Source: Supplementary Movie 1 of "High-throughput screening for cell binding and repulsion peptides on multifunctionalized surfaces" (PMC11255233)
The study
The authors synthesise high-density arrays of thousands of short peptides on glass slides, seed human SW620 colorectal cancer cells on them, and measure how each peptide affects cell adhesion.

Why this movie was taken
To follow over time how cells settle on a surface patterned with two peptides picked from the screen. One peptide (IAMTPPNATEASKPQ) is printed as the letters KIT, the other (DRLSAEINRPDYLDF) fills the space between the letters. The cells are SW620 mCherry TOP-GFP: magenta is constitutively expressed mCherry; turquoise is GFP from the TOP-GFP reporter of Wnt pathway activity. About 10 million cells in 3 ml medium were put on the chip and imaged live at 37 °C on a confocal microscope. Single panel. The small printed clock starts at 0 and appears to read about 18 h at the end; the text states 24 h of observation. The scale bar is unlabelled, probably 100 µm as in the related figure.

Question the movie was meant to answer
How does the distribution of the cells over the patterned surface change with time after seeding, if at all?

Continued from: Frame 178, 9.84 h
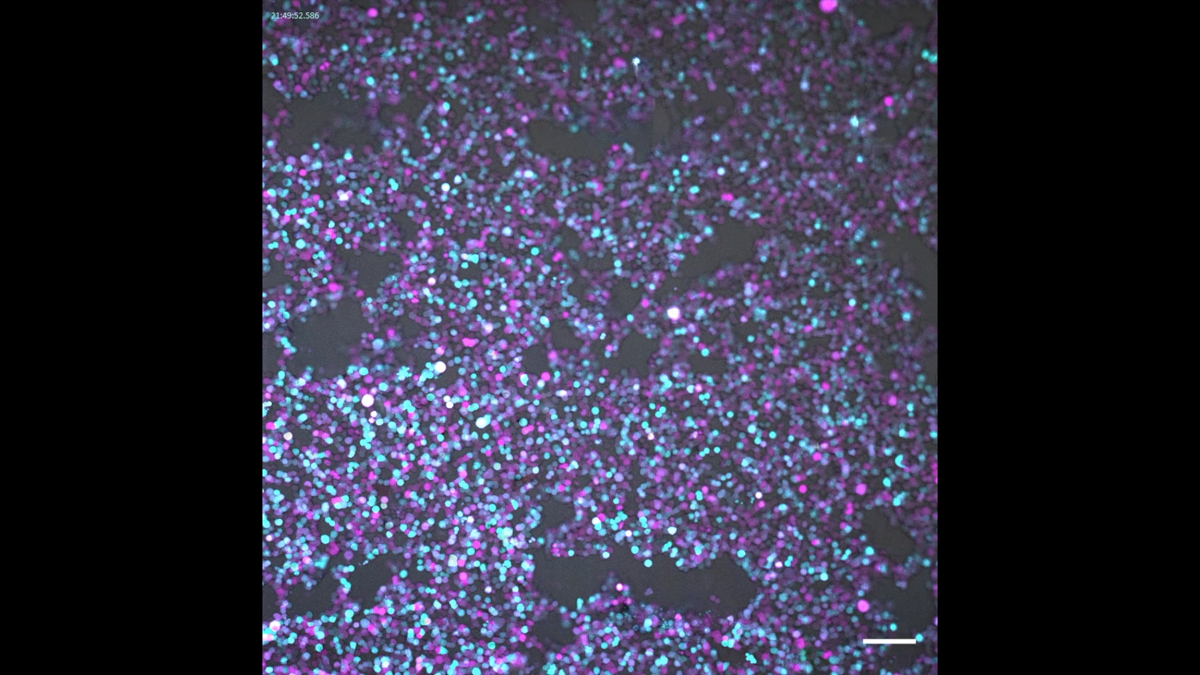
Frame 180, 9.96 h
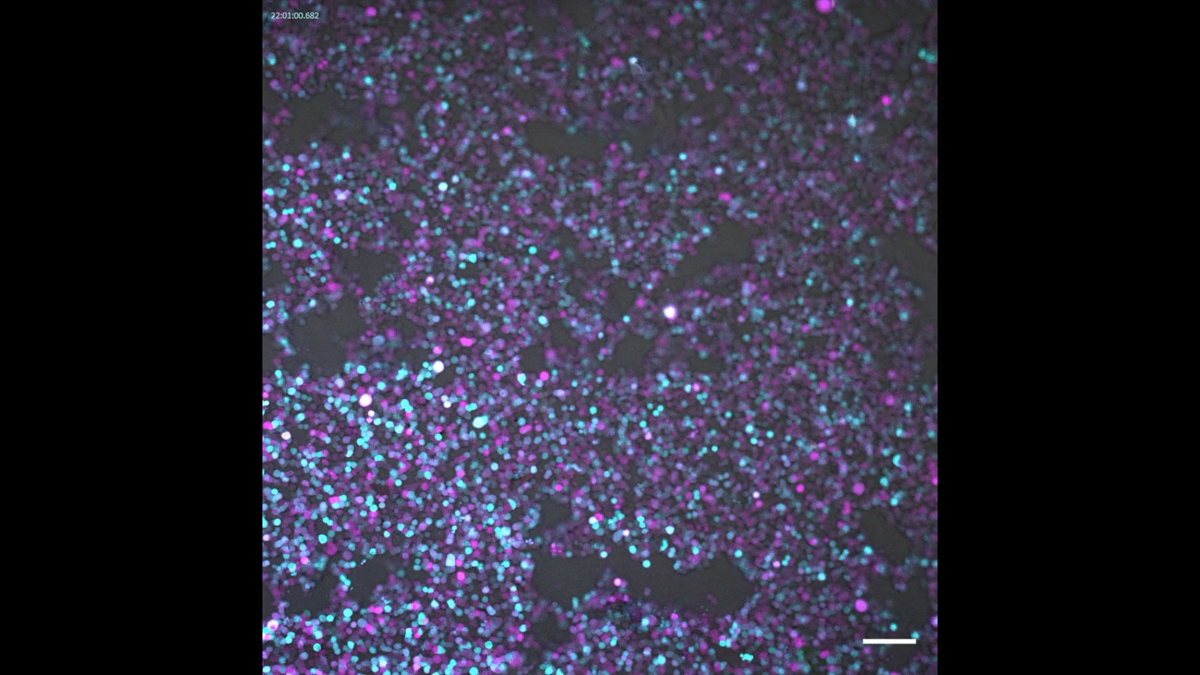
The SW620 layer does not visibly rearrange over these 11 minutes (21:50 to 22:01 on the clock). Gap margins, narrow strands and bright landmark cells keep their relative positions, apart from a small common shift of the field. The remaining cells are still in the near-balance reached hours ago, with no new retraction or recolonisation. The letter-shaped openings persist, but this short hold cannot say how much of that is poor grip on the strokes and how much is cell-cell cohesion at their margins.

mCherry and TOP-GFP both fade across most of the field, and many cells also look softer. In general, both fluorescent proteins last for hours, so a synchronous fall within minutes is much more likely a focus or illumination change than falling Wnt activity or cell death. It also strengthens the earlier suspicion that the previous gain in brightness was optical. Faint cells within the long lower gap become hard to see too, but because everything dims, their fading is not evidence that they detached.

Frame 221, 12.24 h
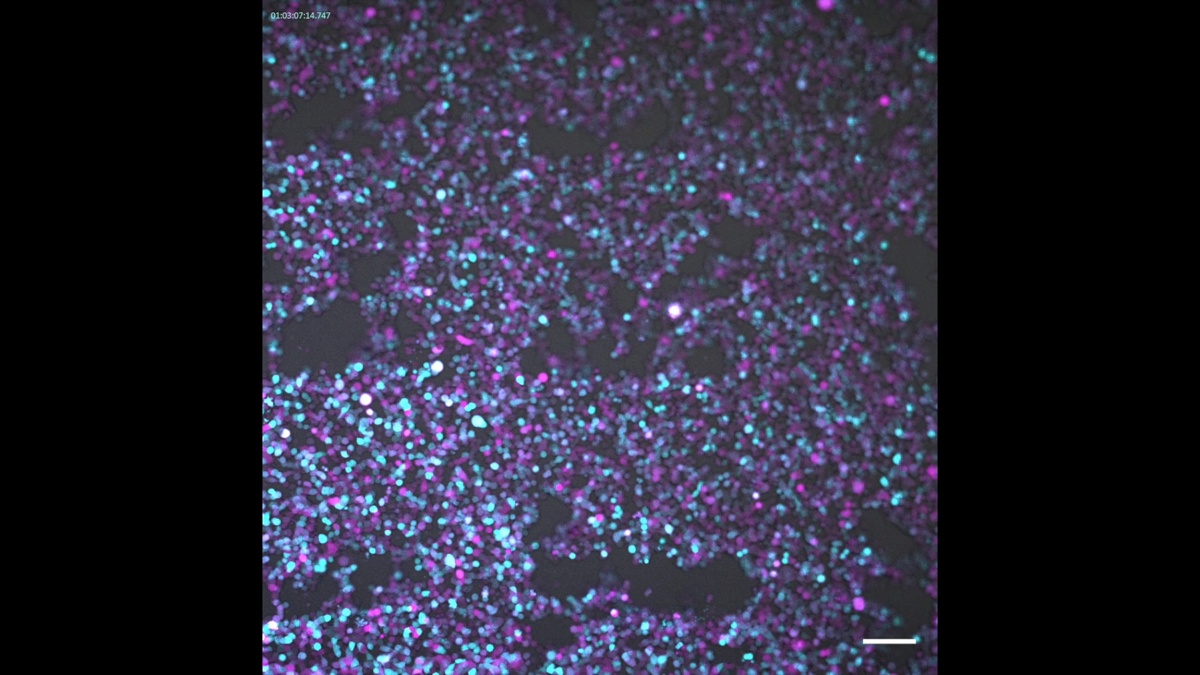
After about five hours (22:01 to 27:07 on the clock, now past one day), the SW620 layer has resumed slow local remodelling within the letter strokes. The central openings of the sideways K become more continuous as the cells dividing them thin into a narrow strand, mostly by about 23.5 h. Small new openings appear beside the left-hand gaps, while cells string across the oblique opening late in the interval and subdivide it.

An mCherry-bright cell next to the left-hand gap draws out into a thin crescent, so some cells can deform, perhaps pulled by neighbours or spreading. A bright cell at the tip of the mound beside the long lower gap moves back into the mound between about 23 and 25 h, which fits cell-cell tension gathering weakly held cells into groups. The partial bridging also allows limited migration or resettling.

Small mCherry fragments appear for a few hours in the long lower gap, and another scatter of them lies between the left-hand gap and the crescent cell, probably debris from dying cells. The broad letter shapes hold, as do most landmark cells, and TOP-GFP shows no margin-specific change.

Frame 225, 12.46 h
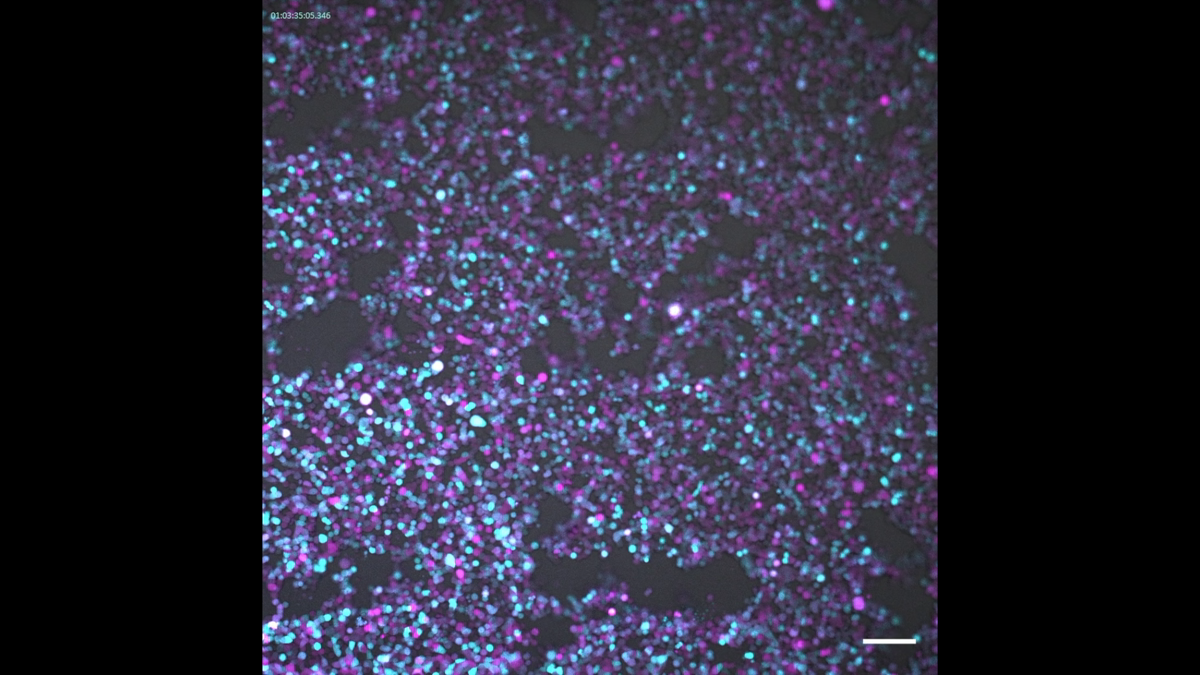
The SW620 layer is nearly static over these 28 minutes (27:07 to 27:35 on the clock), so any remodelling is too slow to redraw the openings in half an hour. Bright landmark cells and the margins of the broad gaps keep their places. The clearest possible change is in the narrow strand hanging into the central openings of the sideways K, where a few cells shift by about a cell width and their links look sparser. With few neighbours and probably weak grip on the stroke beneath them, such cells can still be pulled about, though the strand is too faint to say that it has broken.

The mCherry-bright crescent cell near the left-hand gap stays elongated, so its deformation is sustained and not a brief distortion. That fits either continued tension from neighbours or local attachment, and it does not move into the bare area. TOP-GFP shows no consistent change. The letter shapes persist, so the interval is consistent with peptide-specific sorting but adds no new test of it.

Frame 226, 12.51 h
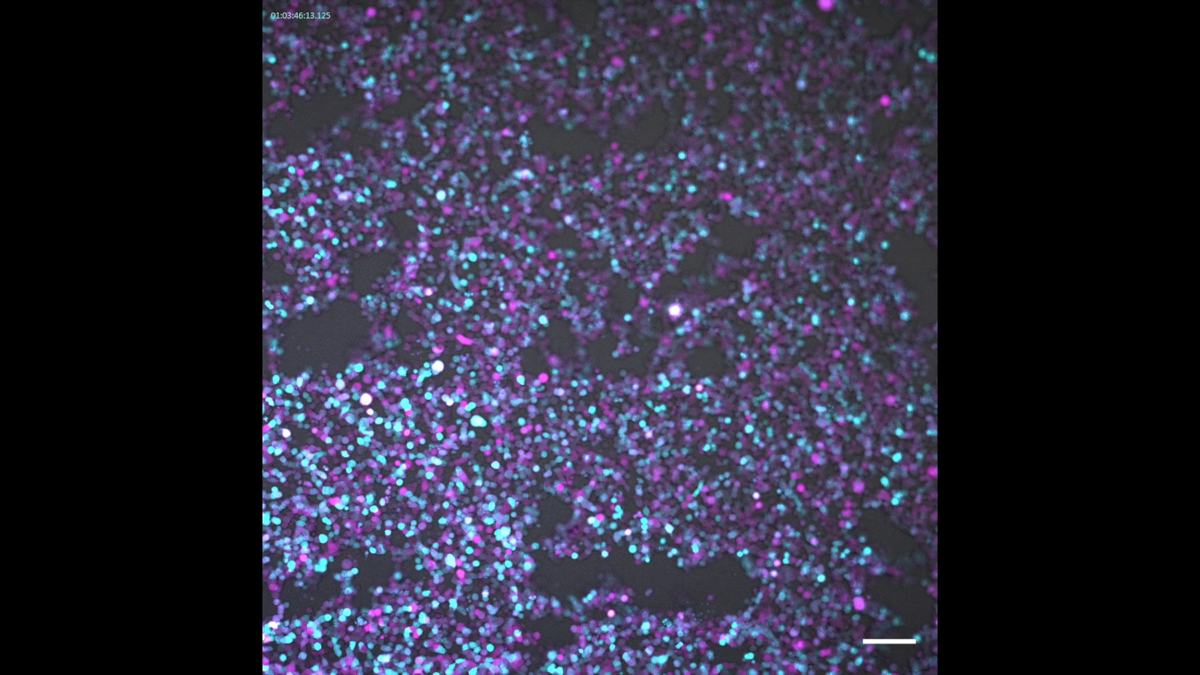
The SW620 layer does not visibly rearrange over these 11 minutes (27:35 to 27:46 on the clock). Gap margins, bright landmark cells and the packing of the dense lower-left cells all keep their places, and no opening gains or loses a clear group of cells. The remaining cells are still held by the surface, by one another, or both, and the slow remodelling of the preceding hours does not show on this timescale. The few cells in the strand within the central openings may shift again by up to about a cell width, which fits weak anchorage, but they are too faint to give a direction.

The mCherry-bright crescent cell keeps its shape and position, so it is neither rounding up nor crawling into the nearby gap. Many cells look slightly brighter in both markers, more likely from focus or illumination than from rising Wnt activity. The openings keep their sideways-letter shapes, with no change that would test how strongly each peptide holds the cells.

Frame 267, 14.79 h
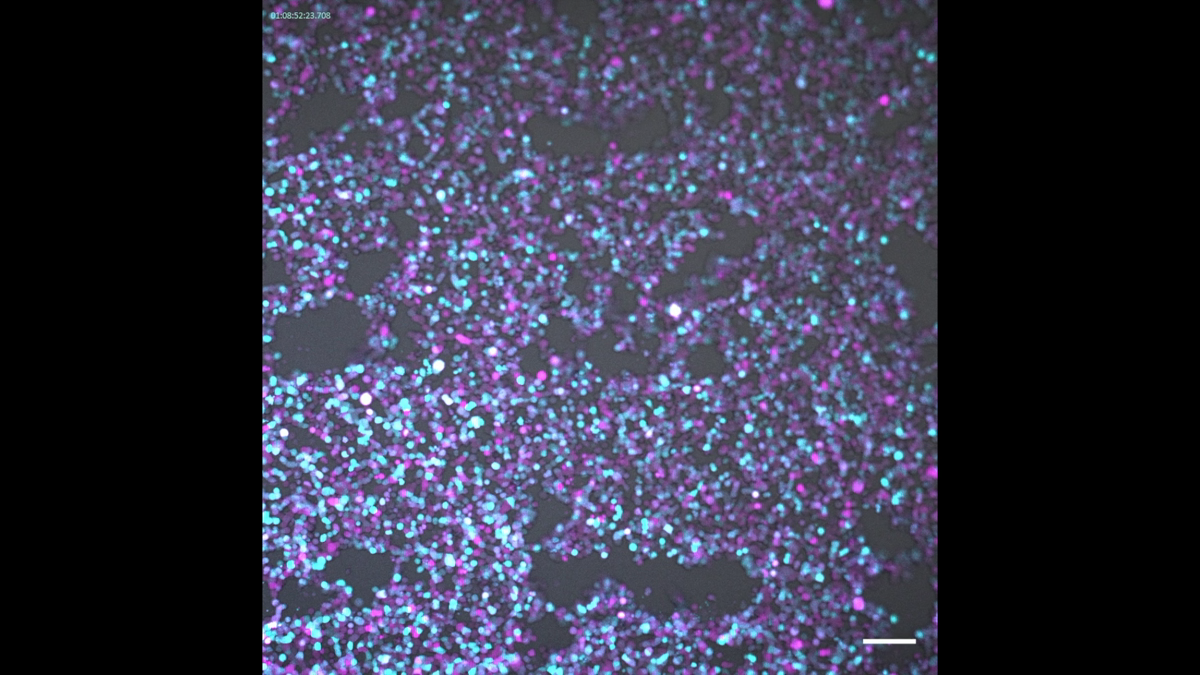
The SW620 cells keep tightening into compact groups between 27:46 and 32:52 on the clock, so slow remodelling continues beyond a full day. In the lower-left gap, loosely arranged cells draw into a narrow arc by about 30.4 h, leaving cleaner bare surface beside it. Cells on the lower rim of the long gap likewise gather into a rounded mound. These cells are regrouped, not simply lost, which supports cell-cell adhesion and cortical tension pulling weakly held cells off the letter strokes and together.

A blurred round cell lies in the cleared lower-left gap from about 30.5 h. By about 31.5 h a similar cell, probably the same one, rests several cell widths away near the gap's lower side and stays there, so it probably drifts loose just above the chip and some cells do detach. The oblique opening becomes more continuous again, so its earlier bridging was not stable recolonisation.

Within the dense lower-left area, one large TOP-GFP-bright cell turns from a smooth oval into a tight rosette of lobes at about 31.6 h, by division or fragmentation. The general brightening includes the bare background, so it is probably optical and not rising Wnt activity. The letter-shaped openings persist.

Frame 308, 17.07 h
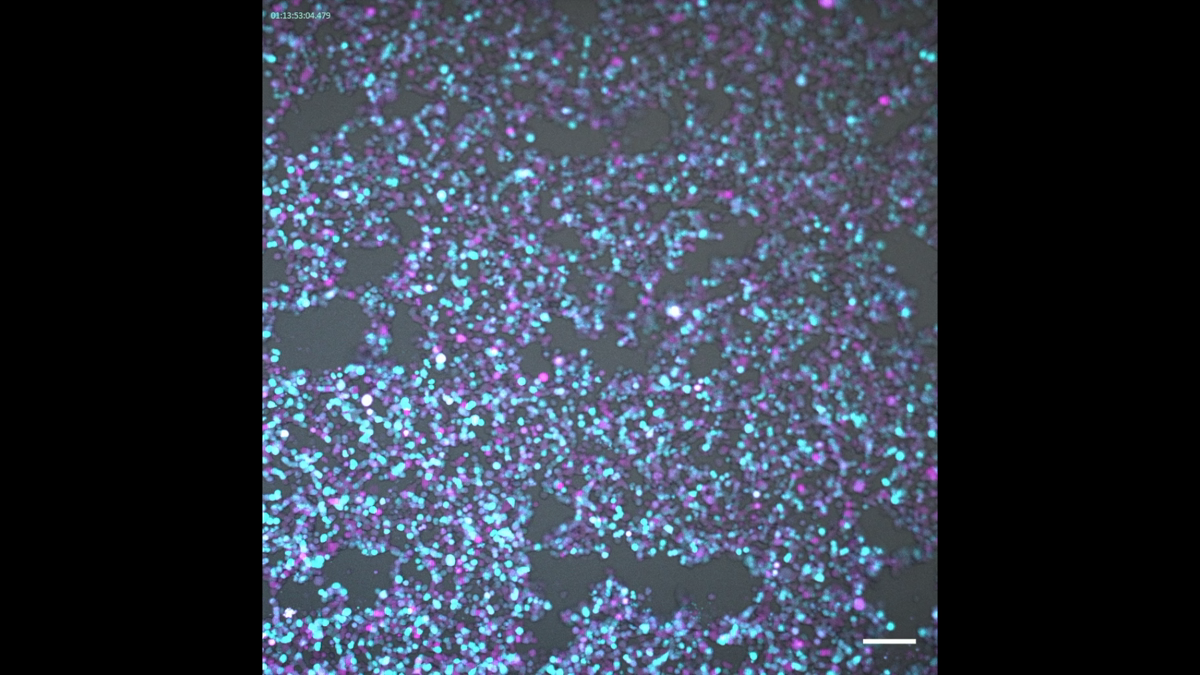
From 32.9 to 37.9 h on the clock, the SW620 cells mostly hold their letter-shaped openings while some margins still retract. The small opening below the long lower gap joins it more fully as the intervening cells draw aside, leaving a taller mound beside the junction. This fits continued cohesion and tension among weakly held cells.

Along the margin below the left-hand gap, a cell bright in both markers becomes lobed at about 33.5 to 34 h, then smaller and round by 34.5 h beside a TOP-GFP-bright body, by apoptosis or shedding. A nearby TOP-GFP cell becomes equal round bodies by 36.4 h, more like division. Another lobed body appears beside the lower-left gap. The elongated mCherry cell nearby, probably the earlier crescent, shortens and rounds, so its stretched state was reversible.

A small bright body drifts across the left-hand gap to its lower margin, and a few TOP-GFP cells settle at its outer edge, too few to count as recolonisation. Late on, cells begin to string across the upper central opening. The TOP-GFP to mCherry ratio rises by about two fifths because mCherry falls by nearly a third while TOP-GFP stays level, equally near and far from gaps. An mCherry or optical change is likelier than a Wnt response.

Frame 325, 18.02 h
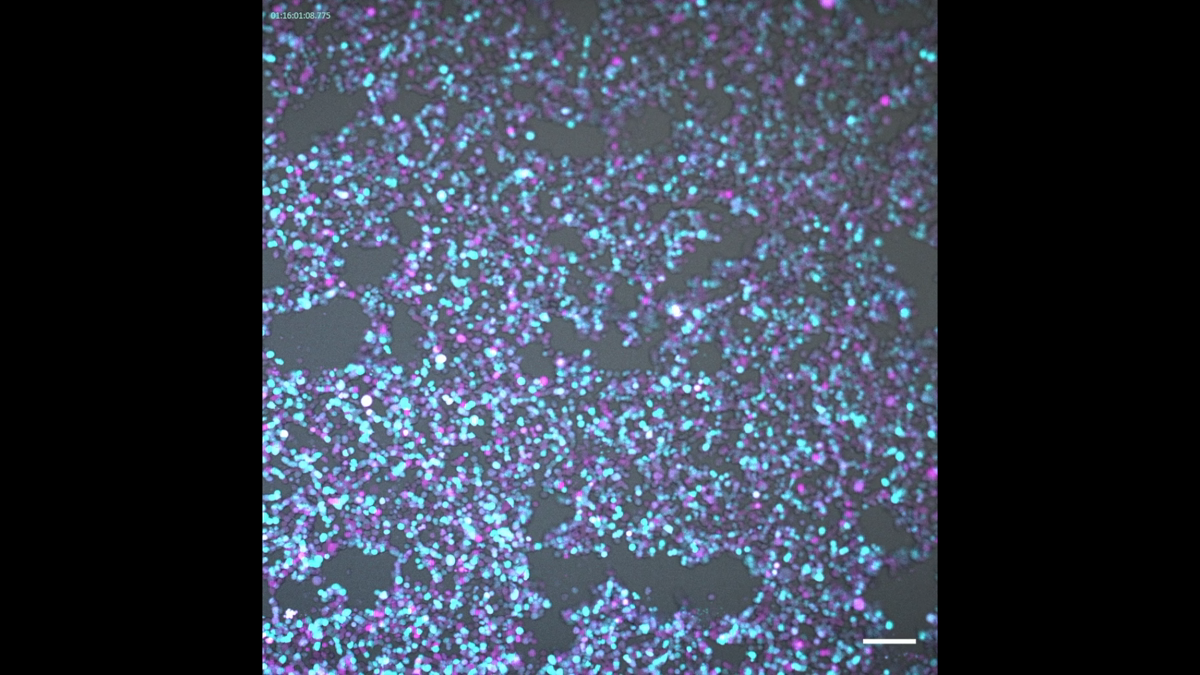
The SW620 layer is again close to a standstill from 37.9 to 40.0 h on the clock: the openings keep their sideways-letter outlines and most landmark cells keep their neighbours, so attachment and cell-cell cohesion still roughly balance tension. The clearest exception is the upper central opening, the I, where the string of cells begun just before is complete by about 38.4 h and divides it. As with the earlier bridging of the oblique opening, this could be limited migration or resettling, and may not last.

In the pocket above the long lower gap, a small bright body leaves the margin at about 38.6 h, drifts several cell widths over the bare area and lodges against the cells on the other side by about 39.5 h. A fainter one appears in the long gap at about 39 h and drifts too. They are probably loose cells or dying-cell fragments, which shows that some material finds no hold on the strokes. The few TOP-GFP cells at the left-hand gap's outer edge stay there without advancing, so there is still no real recolonisation.

TOP-GFP shows no margin-specific change. The cells have moved from an even carpet to a lasting negative of the printed letters, best explained by weaker grip on the letter peptide.

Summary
SW620 cells sort themselves over about 10 h by balancing grip on the peptide surface against adhesion and tension between cells. They begin as an even carpet of round, separate cells. Thinning starts within about 1.5 to 2 h on the printed clock: where openings will form, cell density falls a fifth below the surroundings by 2.5 h and to half of them by 5.5 h. Gaps are plain to the eye from about 3.5 h, then widen and merge until about 8 h. By 10.5 h the openings form legible letters lying on their sides.

From then to 40 h the letters persist and clear further, while strands thin, regroup or briefly bridge them. Cells between the strokes stay within about a cell width. Cells starting on the strokes move farther: about two fifths of those followed were traced out to the margins, where they pile up. Others were lost from view or from tracking, so some lifting off is possible, and a few loose bodies drift over bare surface late on. Scattered fragmentation, probably apoptosis, contributes little. TOP-GFP stays mixed between neighbours and never follows the gap margins.

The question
Yes, the distribution changes, from uniform to patterned, and the movie answers this clearly. The carpet at 0.00 h has no pattern. At 4.78 h (10.5 h on the clock), and more cleanly at 9.79 and 18.02 h, cells are depleted from strokes forming a sideways T (the long lower gap with its pockets), a K (the central and oblique openings) and an I (the upper central opening). The same shapes recur at a regular distance to either side, far above chance from about 8 h on. Cohesion alone would not be expected to draw repeated letters.

The letter peptide, IAMTPPNATEASKPQ, therefore probably holds cells less well than DRLSAEINRPDYLDF, in keeping with the movie's title, which names cell-repellent and adhesive peptides. The cause is only partly answered: sideways movement off the strokes is seen, but its share against detachment is not settled, and there is no swapped-peptide control.

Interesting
1. Sorting starts early but is slow, taking about 5.5 h to halve cell density on the strokes. Contacts may need to mature, or tension to build, before weakly held cells are pulled away. The time course is clear, its cause uncertain. Test with integrin-blocking antibodies, serum-free medium or blebbistatin, and with gentle washes at successive times.

2. Cells repeatedly bridge the strokes, especially in the K and the I, then often withdraw. Some strand cells also sit out of focus above the chip. Cell-cell adhesion may carry cells across poorly adhesive surface. I am moderately sure of the bridging, less of the mechanism. Test by blocking E-cadherin and by printing strokes of different widths.

3. The TOP-GFP to mCherry ratio rises across the whole field late (about 31 to 38 h), because mCherry falls by about a third while TOP-GFP stays level. Bleaching, lower mCherry expression or an optical change could cause this, so it is not evidence for more Wnt activity. Test by imaging with reduced exposure, a FOP-GFP control with mutated TCF sites, and several seeding densities.

